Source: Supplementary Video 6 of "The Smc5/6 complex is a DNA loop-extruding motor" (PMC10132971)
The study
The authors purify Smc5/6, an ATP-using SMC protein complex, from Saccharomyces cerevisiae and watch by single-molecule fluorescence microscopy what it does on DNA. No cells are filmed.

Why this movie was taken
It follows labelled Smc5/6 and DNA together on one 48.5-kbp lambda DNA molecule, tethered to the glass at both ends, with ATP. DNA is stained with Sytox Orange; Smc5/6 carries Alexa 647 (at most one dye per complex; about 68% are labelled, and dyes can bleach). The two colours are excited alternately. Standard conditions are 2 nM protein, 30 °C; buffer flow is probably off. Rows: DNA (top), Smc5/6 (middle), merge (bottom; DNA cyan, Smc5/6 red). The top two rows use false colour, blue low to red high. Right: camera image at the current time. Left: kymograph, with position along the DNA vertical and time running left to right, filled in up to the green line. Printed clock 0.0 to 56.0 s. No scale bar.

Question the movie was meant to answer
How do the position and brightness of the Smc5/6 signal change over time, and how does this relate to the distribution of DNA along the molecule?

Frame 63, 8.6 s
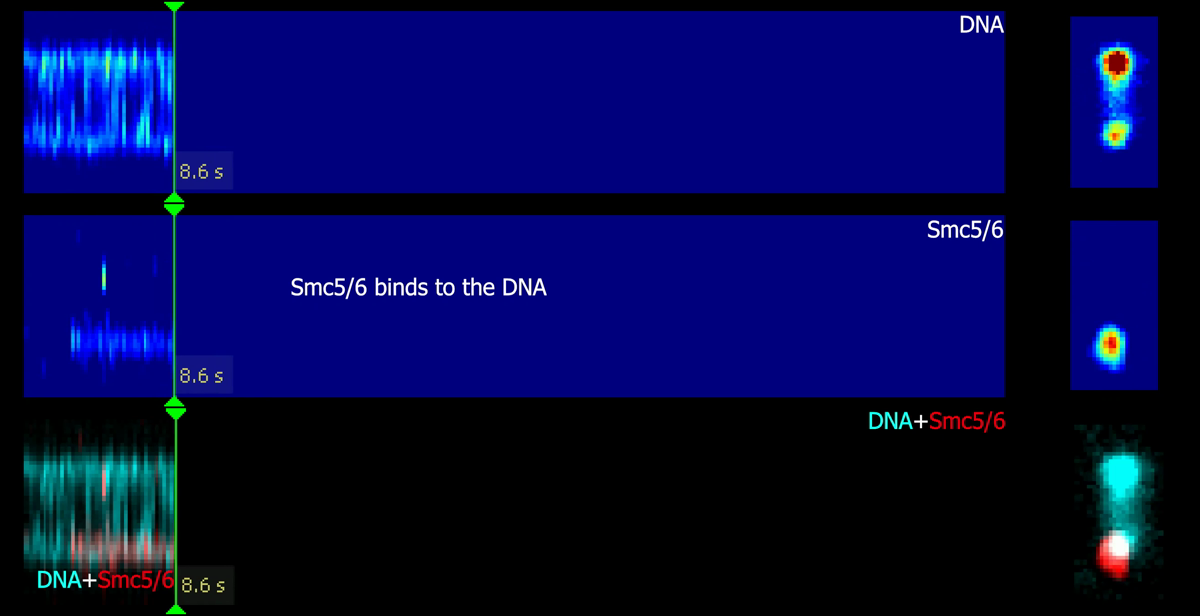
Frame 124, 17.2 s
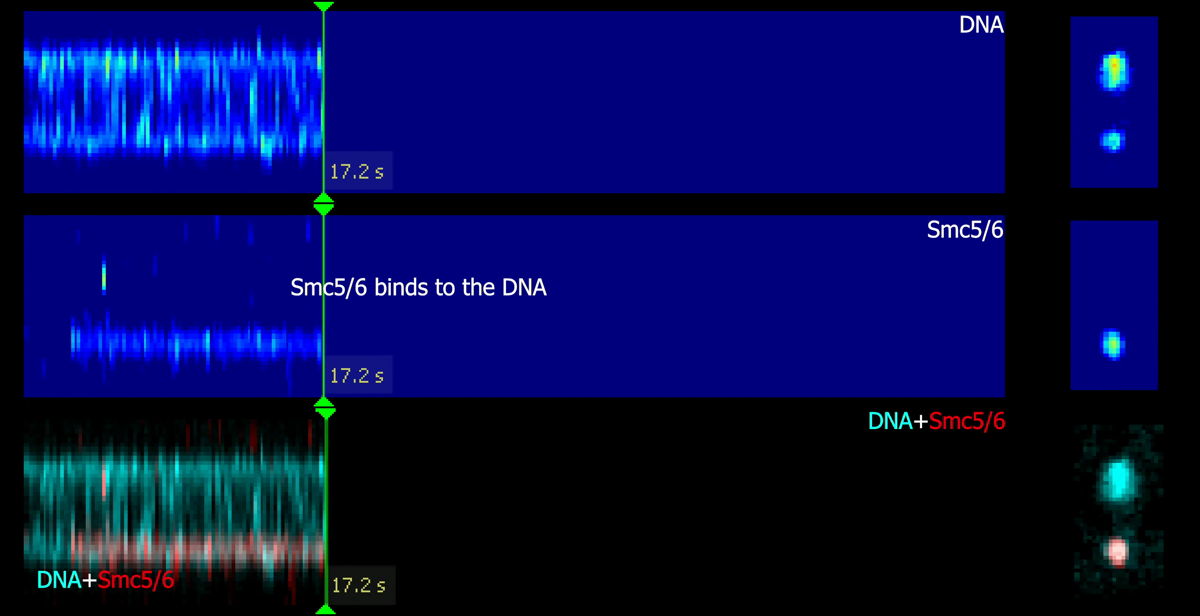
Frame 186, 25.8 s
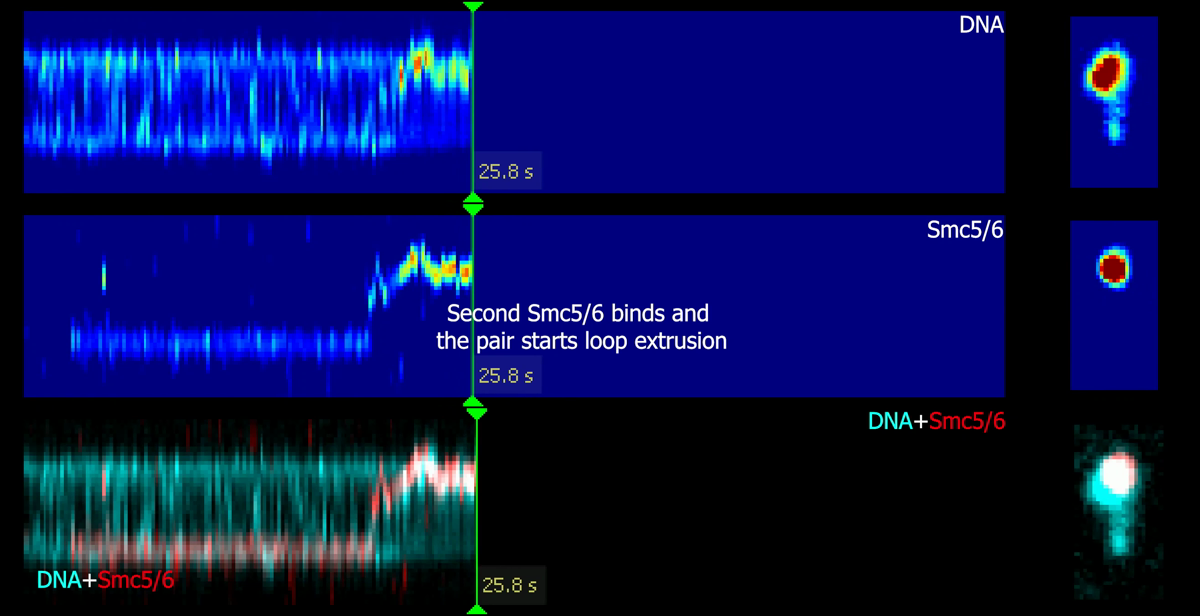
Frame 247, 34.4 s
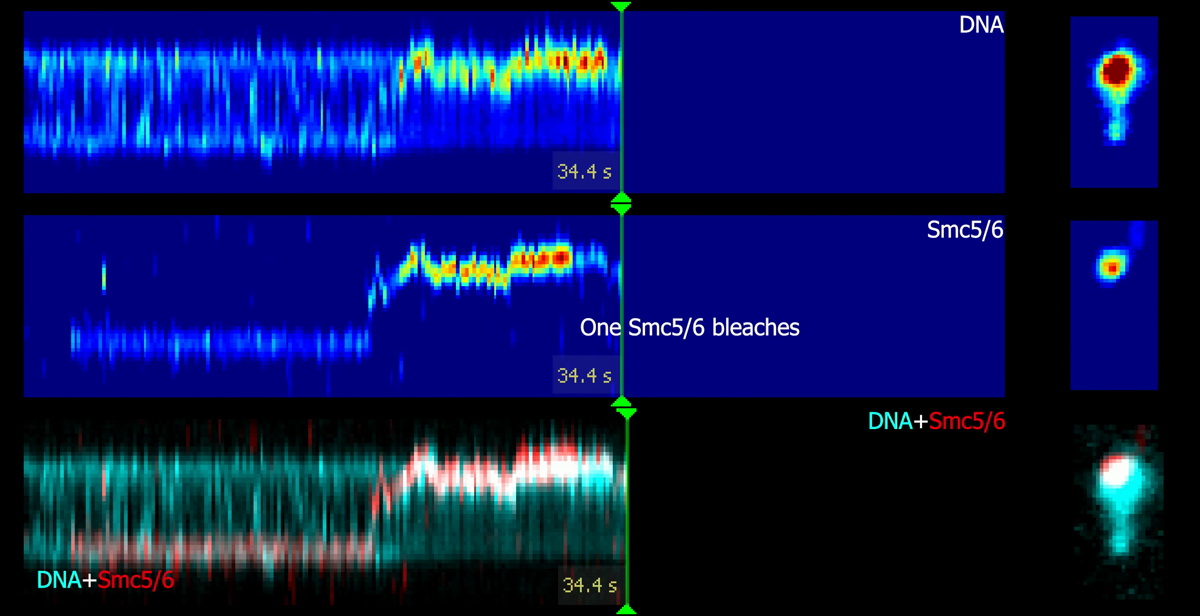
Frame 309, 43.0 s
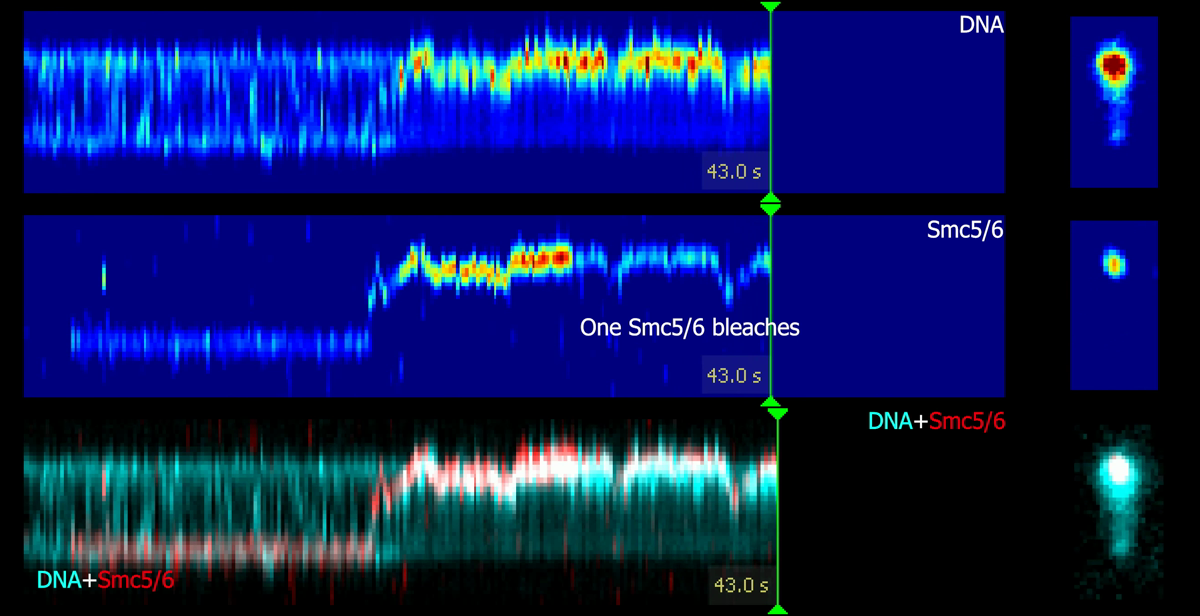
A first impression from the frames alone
The loop base visits an outer position, steps back for about 4 s, then jumps out again. Seen: as DNA gathers, the joint Smc5/6 and DNA track climbs to a peak near the upper tether at about 23 s. It then falls back to an inner plateau at about 24-28 s, dips slightly further inward, and jumps outward at about 28 s to near its earlier position. The notes describe the 28 s jump but not the earlier outward visit and retreat. So 28 s may be a return rather than new extrusion, and base mobility did not begin with the 31.5 s signal drop. Inference: the base may switch between two holding states, DNA may move between the loop and its short near arm, or a contact with the glass may have formed at about 24 s and broken at 28 s.

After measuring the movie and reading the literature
DNA loop base moves in, then back out
Soon after one Smc5/6 pair began a DNA loop, its base reached the upper DNA anchor, sat about half a micrometre further in for some four seconds and returned, probably because DNA passed between the loop and the short arm rather than because the motor has two fixed holding positions.

Smc5/6 gathers DNA into a loop on a molecule fixed at both ends, so the loop base reports how the remaining DNA is shared between two arms. The first reader saw the base climb to the upper end at about 23 s, fall back, and move out again at 28 s.

The movement is real in this one molecule. Smc5/6 lies at 9.0 px at 22.2-22.8 s (four frames), 12.7 px at 23.4-27.8 s and 9.7 px at 28.0-31.4 s, and the DNA spot follows: roughly half a micrometre. The kymograph agrees, the lower DNA end does not move with it and the base was not swung sideways at the peak. The step at 28.0 s exceeds frame noise, less clearly slow wandering (p=0.022). The base was thus mobile before the signal drop at 31.5 s.

Of the reader's three ideas, glass contact predicts reduced sideways jitter and the reverse is seen (0.87 vs 0.38 px). Two holding states are not needed, because the outer position is the upper DNA end and inward depths vary, but they are not excluded. DNA exchange between loop and near arm fits best. At 28 s far-arm density falls to 0.85, exactly what stretching an unchanged far arm predicts; over 8 transitions of this molecule, 7 agree with that prediction and all 8 exclude simple arm-to-arm transfer. The first retreat is different: far-arm density falls where stretching predicts a rise, suggesting the far arm was still being reeled in. 'Return rather than new extrusion' is then only half right.

Several results speak against certainty. Normalising to total signal removes most of the far-arm loss in the first retreat; total signal itself falls when the base is inner; the below-base fraction is unchanged; frame-wise correlation is weak. The near arm is never resolved, and motor action cannot be told from slippage. Movie 2 shows a slower shift and return, but with DNA passing between arms. Movie 4 shows no return beyond 0.24 µm. So 1 of 2 other loop movies resembles it, by a different route.

The paper plots this molecule in Fig. 3e without comment, and reports that loops move in either direction after extrusion halts. Cohesin is reported to alternate sides, and two-sided reeling to push loops toward the shorter end. This is an ordinary, now measured, case of known behaviour; what is left as new is the measurement itself and the early timing.

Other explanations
1. Two discrete holding states (about 10%). For: two components beat one over 22-52 s (BIC 594 vs 642). Against: equal over the window in question (193.6 vs 194.1); a continuous position limited by the tether would also look two-component; later inward means range from 11.5 to 14.7 px. Not excluded.
2. Glass contact 24-28 s (about 5%). Predicts less sideways jitter; seen is more: 0.87 px inner vs 0.38 px in both outer dwells. Contact near the upper tether is not excluded, nor is the outer quietness a test of it.
3. Sideways swing projected on the axis (<5%). Base central at the peak (x 10.1±0.4) and in the inner dwell (10.2±0.9); the 2.8 px swing at 23.2 s came during the retreat.
4. Drift, saturation, bleaching (<2%). Lower edge does not follow, unsaturated kymograph agrees, Smc5/6 drop is later at about 31.5 s.
5. Passive wandering or slippage of a loop rather than motor action. Compatible with the best reading and not separable from it; p=0.022 under strongly correlated noise. As a share of the best reading, roughly even.
6. Loop sliding with DNA passed from arm to arm and loop size fixed (about 10%). Predicts unchanged far-arm density; 8 of 8 transitions exclude 1.0, but clipped background weakens this, and Movie 2 supports it for another molecule.

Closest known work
Nearest: PMC10132971 (source, opened): same molecule plotted, loop movement in either direction stated and shown for other molecules. Left as new: the track of this early excursion is measured, and far-arm density is compared with a stretch-only prediction.
PMC10132984 (opened, passages): cohesin frequently reels from one side then the other, switching many times; loops shrink by several kb after barriers. Same kind of back-and-forth; different complex.
PMC7316503 (opened, passages): two-sided reeling displaces a loop toward the shorter DNA end; no direction switching seen at their resolution. Same assay; egg extract, cohesin and condensin.
PMC7295573 and PMC7793625: search hits only, not opened.

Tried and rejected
Absolute kilobases per arm: dropped, total signal varies with base position and background is clipped. DNA above the base (8.5% inner vs 5.8% outer2): intervals overlap. Movie 4 levels in a check: discarded, the time axis was miscalibrated; redone in a check using line positions at frames 20 and 280, with frame 140 consistent and the detection at frame 60 failing. Two-ramp model: no gain. Sticking suppressed by jitter test: came out opposite.

